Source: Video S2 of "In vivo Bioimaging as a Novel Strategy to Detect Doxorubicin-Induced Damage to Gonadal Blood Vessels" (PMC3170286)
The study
The authors set up live imaging of blood vessels in anaesthetised adult ICR mice (7-8 weeks old) to test whether chemotherapy drugs have acute effects on blood vessels. They use ultrasound for blood volume and flow, and a fibred confocal fluorescence microscope (Cell-viZio) for the microvasculature of the ovary and the femoral region. Doxorubicin is compared with paclitaxel and saline.

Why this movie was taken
It is an example of small vessels (defined as under 15 µm in diameter) in a mouse given intravenous doxorubicin (8 mg/kg). FITC-dextran (2,000,000 Da), injected into the blood beforehand, is the bright signal and marks the vessel interior; excitation is at 488 nm. Single greyscale panel, round field of view, scale bar 20 µm. Recording is said to start at the time of the doxorubicin injection; the printed clock runs from about 2 min 38 s to 10 min 4 s, and its zero relative to the injection is not stated. Live display was 12 frames/s. Unsure: whether this is ovary or femoral region, and which of the paper's two similar small-vessel movies it is.

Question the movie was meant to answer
Does the appearance of small vessels, or the distribution of the dye signal, change over the minutes after doxorubicin, and if so when and where?

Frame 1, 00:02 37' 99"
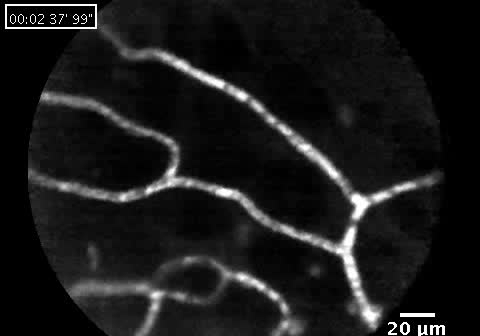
These are capillaries, the exchange vessels of the microcirculation: endothelial tubes one cell thick, supported by basement membrane and pericytes, though only the plasma inside them is labelled here. Against the scale bar the lumens are roughly 5-7 µm wide, so red cells must pass in single file, deforming as they go. Arterioles upstream largely set the flow, while pericytes may adjust capillary calibre locally. The 2,000,000 Da FITC-dextran is too large to cross a healthy continuous endothelium in quantity, so it reports two things: which lumens contain plasma, and whether the wall holds it in.

The experiment asks whether doxorubicin, which reaches the endothelium first when given intravenously, disturbs perfusion, calibre or barrier within minutes, well before death of the tissue cells would be expected to matter.

At this point the network is filled and appears intact. Dextran runs continuously through the branches and junctions, the walls are smooth, and the tissue between them is dark, so there is no obvious leak. Short dark gaps along the brighter capillaries are probably blood cells excluding dextran, which suggests perfusion, although one frame cannot prove flow. Dimmer segments, such as the small loop, probably lie out of focus. Since drug may already be circulating, this is an early reference rather than a certain pre-drug baseline.

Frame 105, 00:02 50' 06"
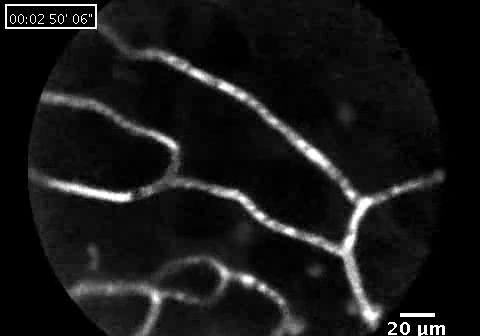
The capillaries are perfused: the dark gaps rearrange in the bright plasma while the lumens stay fixed, as expected if blood cells are being carried through. This supports the earlier reading of the gaps.

Cell spacing is uneven. About two and a half seconds before this frame, a nearly cell-free plasma column some 45 µm long filled the near part of the middle capillary, with a dark, probably cell-packed stretch behind it at the junction. Less than a second later ordinary mottled blood had replaced it, so if it left intact the blood moves at 200 µm/s or more, close to the 240 µm/s mean in resting rat muscle capillaries (PMC8087980). The similar column now filling one branch beyond the far fork is therefore a second one. Both have plasma on the side away from the junction and dimmer blood on the side toward it. A slower, stiffer leukocyte moving toward the far fork could produce this, with plasma ahead and red cells queued behind, but uneven red-cell partitioning at forks is also possible and no leukocyte is identified.

Calibre is essentially unchanged and the surrounding tissue remains dark, so these brightness shifts probably reflect normal capillary traffic rather than a drug effect.

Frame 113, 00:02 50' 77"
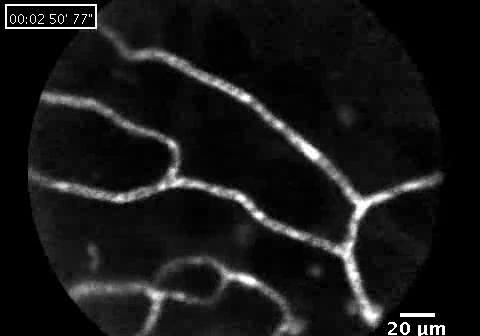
The blood in the forked capillary has turned over within 0.7 s, so the uneven cell spacing was a brief traffic event rather than an obstruction. The nearly cell-free plasma column and the dark gap at its end are gone from the branch beyond the far fork, which now carries finely mottled plasma and cells. The fork itself, dim and probably packed with cells before, has brightened as plasma returned.

If the column moved on intact, its trailing end crossed the roughly 60 µm to the edge of view, at 85 µm/s or more. That is only a lower limit and agrees with the faster minimum from the first column. A leukocyte passing through without sticking would fit but remains a guess.

The long neighbouring capillary also looks more evenly filled; faster cells blurring within a frame could contribute. Lumen widths hold and the tissue stays dark, giving no sign of constriction or leak.

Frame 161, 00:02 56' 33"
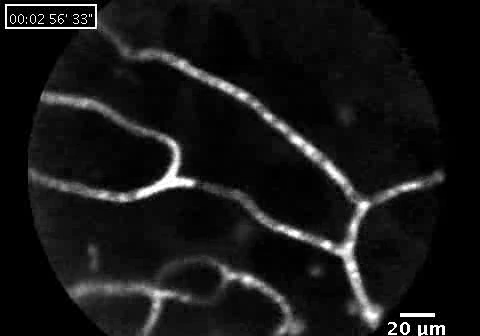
A third train of separated plasma and cells has reached the far fork. For about five seconds the capillaries carried ordinary mottled blood; then, within roughly 0.7 s, nearly cell-free plasma filled the fork and the first 20-25 µm of both branches. It ends sharply 10-15 µm back in the middle capillary, where a dim stretch of some 40 µm, probably packed with cells, follows.

If flow runs toward the fork, as earlier inferred, this is the pattern expected when one slow cell holds up those behind while cells ahead move on. At each recurrence the plasma has been on the same side, ahead of the dim blood, which strengthens the leukocyte explanation, though no such cell is resolved and a cluster of red cells could do the same. Because blood crosses this field in well under a second, the train probably assembled upstream and was carried in.

The other capillaries keep their beaded traffic, so no lasting obstruction is apparent. The dim stretch keeps its width and the tissue stays dark: a change in blood composition, not constriction or leak.

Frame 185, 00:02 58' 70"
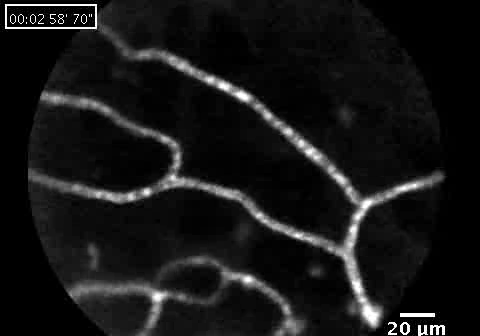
The capillary network has cleared its third plasma-and-cell train and is back to ordinary mixed blood. Within about 0.8 s both the cell-free plasma at the fork and the dim stretch behind it had gone, and over the next 1.5 s the middle capillary and both branches carried only fine, shifting mottling. If flow runs toward the fork, the rear of the dim stretch left the view at no less than about 170 µm/s, in line with the first train, although the direction is still inferred.

Such quick clearance argues against a leukocyte adhering or lodging here, and fits trains that pass through after assembling upstream, behind a slow cell or through uneven cell partitioning.

The once-dim segment refilled at the same width, so a temporary narrowing is unlikely. Elsewhere the beaded traffic continues and the tissue stays dark, with no sign yet of an effect of doxorubicin on calibre, barrier or perfusion.

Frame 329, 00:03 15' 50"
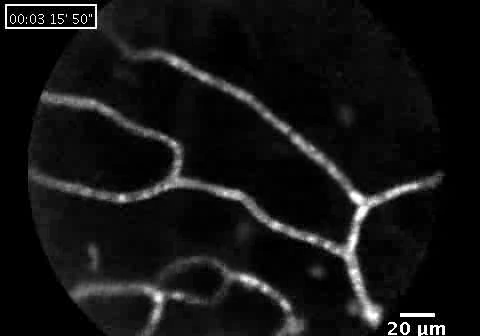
Blood in the long neighbouring capillary has just come to a halt. Until about 3 min 12 s its pattern of plasma and cells changed completely between glances, as in every other vessel here. From 3 min 14 s the same bright and dark beads sit in nearly the same places from the fork to the far bend, while the middle capillary, its branches and the connecting segment keep rearranging.

The last moving blood was unusual. At about 3 min 12 s a sharp dark gap and a dim, probably cell-rich stretch lay 35-55 µm from the fork, with bright, cell-poor plasma ahead. Some 0.8 s later a similar dark stretch lay 100-135 µm along, heading away from the fork at about 90 µm/s if it is the same one, and within another second the column stopped. A slow leukocyte or a packed group of red cells lodging farther along, beyond the view, would give this sequence, but the plug itself is not seen. Pericyte tightening or lost driving pressure could also stop flow.

The lumen keeps its width and the tissue remains dark, so the halt shows neither visible narrowing nor leak. Capillaries also stall spontaneously in the mouse cortex, mostly for less than 8 s (PMC10495839), so doxorubicin is only one candidate.

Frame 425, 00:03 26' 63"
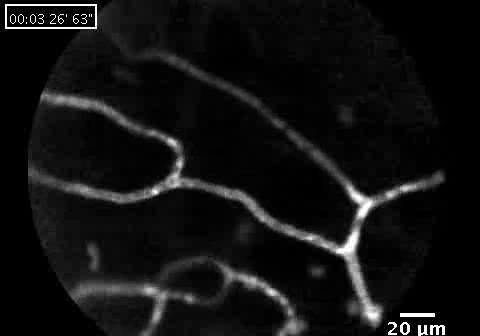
Blood in the long neighbouring capillary stays stalled, and its plasma is bleaching where it stands. The frozen row of beads persists as its FITC-dextran fades, to half in about 8 s, along the whole length; only the stretch at the fork stays bright, where moving blood renews the dye. In the middle capillary the mottling and bright plasma patches keep rearranging under the same laser and fade far less.

This is what photobleaching predicts: flow normally replaces bleached dye, but stagnant plasma is not renewed. Because individual dark gaps, probably trapped blood cells, remain visible between bright plasma, the lumen still holds plasma and cells rather than having emptied. The row is not quite rigid: it creeps 2-3 µm away from the fork in these 11 s, so a little fluid still moves on.

The dim lumen narrows by only about 5 % at half height, little more than fading edges would give, so a general constriction is not evident. The surrounding tissue does not brighten, arguing against substantial leak. A plugging cell or tightened pericyte beyond the view, or lost driving pressure, could hold the column; doxorubicin is only a candidate cause.

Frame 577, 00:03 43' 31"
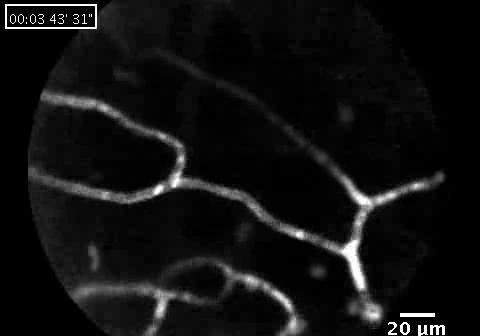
The long capillary still has no through-flow, while its neighbours remain perfused. Over these 17 s its FITC-dextran fades further, leaving a graded bright stretch beside the fork. The connecting segment and the other branch there keep shifting mottled blood, so flow bypasses the long capillary.

The stalled column moves slightly as one piece. Its trapped gaps slide farther from the fork, about 7 µm in all since the halt, until roughly 3 min 38 s, then start back, and the front of fresh dye at the fork moves out with them to about 25 µm. Small pressure changes at the junction are therefore nudging a soft-ended column, and this to-and-fro, more than diffusion of so large a dextran, carries fresh plasma into the mouth. The surviving gaps and nearly unchanged width argue against emptying or general narrowing of the visible stretch.

At the lower fork, another nearly cell-free plasma column appears within the last 2.4 s. It fills the fork and about 25 µm of the lower branch, ending at a dark gap, probably one or more blood cells; the connecting segment stays mottled. This recurrence fits uneven cell partitioning. Tissue remains dark, so the lost signal is not visible as leakage; a doxorubicin effect remains unproven.

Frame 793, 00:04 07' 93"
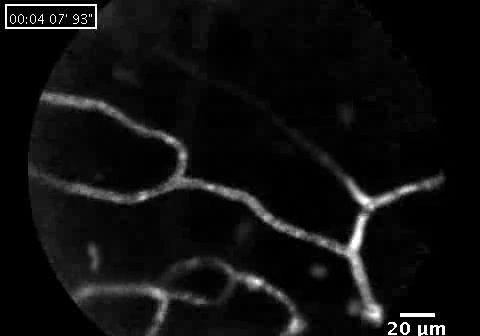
The long capillary remains without through-flow, and its plasma is still not being renewed. Over these 25 s its FITC-dextran fades to barely above background over most of its length, and the brighter stretch beside the fork shrinks to about 15-20 µm as the stalled column eases 1-2 µm back toward the fork and bleaching continues. For so large a dextran, diffusion should reach only some tens of µm in this time, so inflow from the moving blood at the junction could maintain a short stub like this while dye beyond it bleaches. The stub tapers smoothly, with no dark cell at its mouth, so any plug probably lies farther along or outside the view.

The faint beads of the halted blood can still be followed, and the width at half height is within about 10 % of its starting value, so the first 60 µm or more of lumen is still open and filled.

The lower branch's cell-free plasma column was gone within 4 s, and mottled blood keeps moving through the neighbouring capillaries. The connecting segment often carries brighter, plasma-rich stretches than the lower branch, perhaps because red cells favour the faster branch at the fork. Tissue stays dark: perfusion loss remains confined to one capillary, without visible leak.

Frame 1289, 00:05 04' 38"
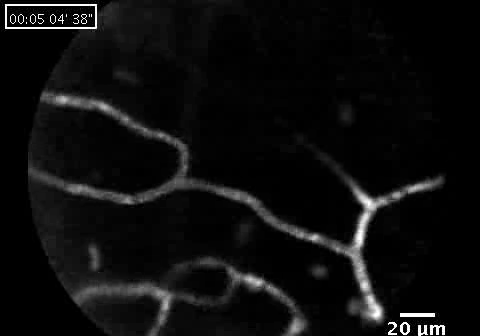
The long capillary stays without through-flow for another minute, and the dye left in it settles into a near-steady gradient. The far part drops to background by about 4 min 37 s. After that the remnant beside the fork changes little: roughly 15 µm stays bright, with a faint, banded tail reaching about 60 µm. The bands, remnants of the halted blood, ease another 3-4 µm back toward the fork by about 4 min 45 s and then pause. A stable profile is what I would expect if dye entering from moving blood at the junction now balances bleaching in stagnant plasma, with this slow rocking helping to mix it in.

Neighbouring capillaries in the same plane keep their width and shifting mottled cells, so neither general dye loss nor a focus shift explains the disappearance. The compact patches between the vessels cannot serve as that check: the whole network has slid about 5 µm sideways while they moved much less, so they probably lie in another layer, perhaps at the probe face.

The visible near stretch still has an open lumen; beyond about 60 µm FITC-dextran cannot distinguish an empty vessel from one holding bleached plasma. Tissue stays dark, and the loss has not spread, so a doxorubicin cause remains possible but unproven.

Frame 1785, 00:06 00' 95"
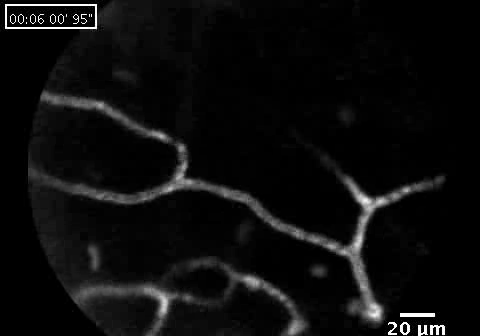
The long capillary remains stalled more than two and three-quarter minutes after the halt, which makes a brief plug by a passing cell less likely. Its column rocks again: between about 5 min 10 s and 5 min 50 s the faint bands slide 3-4 µm away from the fork, and the smooth taper becomes a blunter front about 20 µm from it. Because bands and front move together, this is a small push of fresh plasma from the junction against a soft column, not diffusion.

The connecting segment joins in. From about 5 min 35 s to 5 min 45 s it, the fork and the adjoining branch hold continuous, nearly cell-free plasma, and then beaded blood returns. Stagnant plasma here loses half its signal in about 8 s, yet this stretch stays bright, so plasma probably kept flowing while the cells took the other route at the lower fork. That would be plasma skimming into a slow branch.

Neighbouring capillaries keep flowing. At about 5 min 14 s a cell-poor plasma column some 20 µm long passes along the middle capillary and is gone in less than a second. Their lumens keep their width and tissue stays dark: the perfusion loss has neither spread nor reversed, and doxorubicin's role remains unproven.

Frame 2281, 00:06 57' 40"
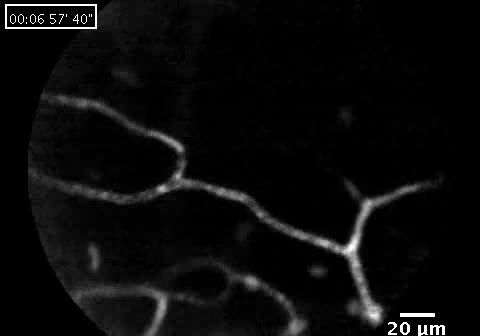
The stalled blood in the long capillary is being pushed back out toward the fork. From about 6 min 16 s its faint bands, which had only rocked by a few micrometres, slide steadily toward the junction, some 25 µm by now, at roughly 0.6 µm/s. The bright stub shortens ahead of them: it persists until about 6 min 29 s, covers only some 10 µm by 6 min 38 s, and is now a faint patch within 15-20 µm, with a dimmer gap at its mouth. The stub is therefore being displaced by bleached plasma from deeper in the vessel rather than starved by a plug at the mouth. The near lumen must be open for the column to slide, so the pressure difference along it has changed sign.

The lumens themselves are starting to narrow. Since about 6 min 30 s the middle capillary, its two branches, the lower branch and the branch beside the fork have each become some 5-10 % thinner without a matching loss of brightness, whereas the nearby loop and trunk keep their width. Active constriction would do this, and so would a fall in pressure inside soft-walled vessels; a slight change in focus could contribute.

Neighbours still carry shifting mottled blood, so they remain perfused. Tissue stays dark, without visible leak.

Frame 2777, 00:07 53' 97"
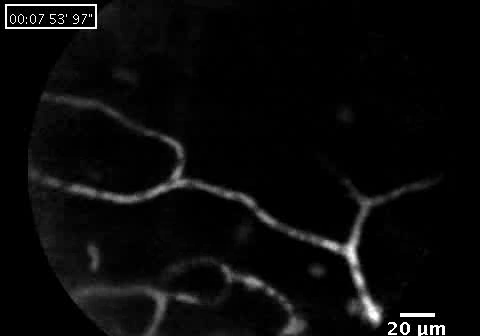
The perfused capillaries have narrowed together. By about 7 min 10 s the middle capillary, both its branches and the branch beside the fork are some 10-15 % thinner than before 6 min 25 s, and the lower branch nearly 20 %, from about 6 to 5 µm. They then hold that width. Most stay nearly as bright and the change remains when equally bright stretches are compared, so fading does not explain it. The beaded capillary nearby loses only about 3-5 % and its loop none. A focus change would have to act on one network alone, so narrowing by constriction or lower internal pressure is likelier.

The long capillary's stagnant column finishes sliding to the fork at about 7 min 5 s. Only 10 µm at its mouth then holds dye, and for some ten seconds the fork and adjoining vessels are dim too, as expected if the bleached plasma empties into slow blood there. From 7 min 18 s fresh plasma pushes back in to about 30 µm, withdraws by 7 min 45 s and returns: weak, reversing pressure at an open mouth. Sustained through-flow does not resume, so the obstruction lies farther along or there is too little pressure to drive it.

The connecting segment and adjoining branch dim, recover and dim again in the same period, so their supply is also unsteady. Cells still stream through the middle capillary, and the tissue stays dark.

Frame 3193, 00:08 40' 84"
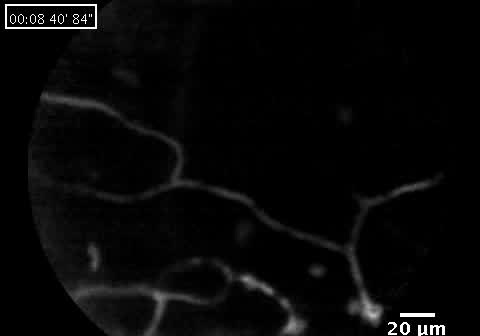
Flow has slowed drastically in the middle capillary's network, so the perfusion loss is spreading. Blood that earlier crossed this capillary between glances now carries cells that can be followed: from about 8 min 30 s single dark gaps travel its whole length toward the far fork at roughly 7 µm/s, at least twenty times slower. This also shows directly that flow runs from the lower fork to the far fork.

The change comes as hesitation and reversal. From 8 min 5 s to 8 min 15 s dim, bleached blood pushes from the adjoining branch through the connecting segment toward the lower fork, then bright plasma pushes it back. From 8 min 17 s to 8 min 24 s bright plasma also enters the upper left branch from the far fork, covering some 60 µm. At about 8 min 25 s supply drops everywhere in this network and the vessels dim together, as slow blood bleaches before it is replaced. Fresh FITC-dextran now appears at the outer ends of the upper left and adjoining branches.

The already narrowed lumens are thinner still, about 20-25 % below their starting width. The beaded capillary slows in the same seconds but remains filled, arguing against general dye loss. The long capillary's plasma pulses shrink to a faint nub. Tissue stays dark, without visible leak.

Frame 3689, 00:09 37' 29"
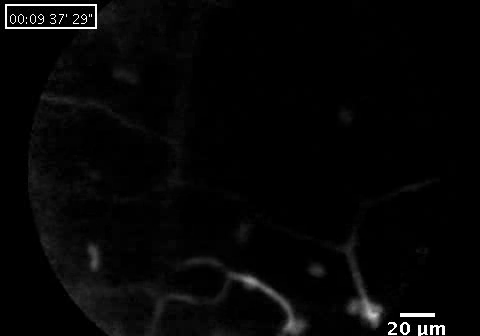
Blood in the middle capillary's network now barely moves, and its dye is lost to bleaching as a result. At about 8 min 48 s single cells still drift from the middle capillary and the upper left branch toward the far fork, at some 4 and 11 µm/s, and leave by the lower left branch at about 14 µm/s, which is therefore the outlet. From 8 min 50 s to 9 min 8 s a pair of dark gaps midway along the middle capillary, probably trapped cells, shuttles back and forth over 20-30 µm; then it creeps on at about 2 µm/s. FITC-dextran fades along the network meanwhile and is faint in the connecting segment and lower branch by 9 min 9 s.

At about 9 min 31 s the lower branch refills from its bright outer end to the fork within a second or so. This is the earlier direction of supply, so inflow has revived briefly rather than reversed. The beaded capillary brightens at the same moment, as if one upstream vessel feeds both. Cells there move through the loop toward the trunk, and they too slow and speed up.

The remaining lumens are about 25 % thinner than at the start, more than the 10 % or less lost when the stalled long capillary faded as far, so narrowing probably contributes. No halo surrounds the fading capillaries, so leakage is not evident. The spread is compatible with a doxorubicin effect, but laser injury or falling systemic pressure could also cause it.

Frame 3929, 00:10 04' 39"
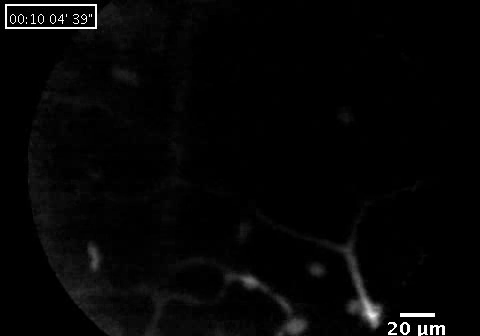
The network ends poorly perfused, supplied only by weak, intermittent pulses in its original direction. At about 9 min 46 s fresh FITC-dextran reaches some 15 µm into the middle capillary from the lower fork, and 0.8 s later about 40 µm, an advance of roughly 30 µm/s, far too fast for diffusion of so large a dextran. The front then stands at 40 µm and fades for some 8-15 s, as unrenewed plasma does here, before a last pulse brightens it and carries it to nearly 60 µm. The near part of the lumen is therefore open, and what fails is sustained pressure or an outlet farther on. Even these pulses stay well below the original speed of about 200 µm/s or more.

The beaded capillary receives fresh dye at nearly the same times and then slows, with single dark gaps drifting through it toward the loop at only a few µm/s. Two networks pulsing together point to a shared cause upstream or a falling systemic pressure, rather than separate plugs in each capillary. Loop and trunk, which lie downstream, end dimmer.

No halo appears, so failing perfusion explains the dye loss better than leakage. Doxorubicin remains a plausible cause, through upstream constriction or plugging, but this movie alone cannot exclude laser injury or falling systemic pressure.

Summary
These capillaries are exchange vessels whose flow depends on upstream arterioles, local calibre and the passage of single-file blood cells. FITC-dextran marks their plasma. From 2 min 38 s all are filled and shifting dark gaps, probably blood cells, show brisk traffic. Trains of cell-poor plasma clear the field within a second, implying about 200 µm/s or more.

At 3 min 13-14 s blood in the long capillary halts, just after a dim, probably cell-packed stretch passes along it. The halted pattern of cells and plasma stays visible, rocks by a few micrometres and bleaches, to half in about 8 s. From 6 min 16 s it slides back toward the fork. Between about 6 min 25 s and 7 min 10 s the still-flowing middle network narrows by 10-20 %. From about 8 min 25 s its flow collapses: single cells can then be followed at 2-14 µm/s, stopping and reversing, and the vessels dim. Late plasma pulses at 9 min 31 s and 9 min 46 s arrive in the original direction. By 10 min 4 s only the lower branch and part of the beaded capillary remain clearly filled.

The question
Yes, the small vessels change, but the movie cannot assign the cause. The long capillary loses flow first (3 min 14 s) and most of its dye by 4 min 8 s, at nearly unchanged width. The middle network then narrows while still bright, by 7 min 10 s, and fades after 8 min 25 s to a few per cent of its starting brightness by 9 min 25 s. Its late lumens are about 25 % thinner than at the start, more than the 10 % or less lost when the stalled capillary faded as far. No halo forms and the haze between vessels falls throughout, so lost perfusion with bleaching of unrenewed plasma explains the fading better than leakage. Doxorubicin is a plausible cause; without a pre-drug baseline or saline control here, laser injury, falling systemic pressure and some focus change remain possible.

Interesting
1. Perfusion fails in two different ways, five minutes apart. The first is a sudden stop of one capillary without narrowing, as a plug beyond the view would give. The second is network-wide narrowing, then slowing, as upstream constriction or pressure loss would give. I am confident of the order and the slowing, less of the mechanism. The same group later found that doxorubicin-treated endothelial cells bind more platelets (PMC3779248), which would favour plugging. Labelled pericytes, leukocytes and platelets, with blood pressure recording and low-laser saline controls, would test this.

2. The narrowing begins as the stalled column in the long capillary starts to slide back to the fork. A fall of pressure at the fork would do both: soft capillaries shrink and stagnant fluid drains toward the junction. Late pulses then reach the middle and beaded networks almost together. I am moderately confident of a shared upstream cause. Imaging the feeding arteriole would test it.

3. Compact patches between the capillaries persist while the vessels fade, but they hardly move when the whole network slides about 5 µm sideways and back. They probably lie in another layer, perhaps material against the probe, and so are poor evidence for leak or for steady focus in the capillary plane. Depth stacks would settle this.

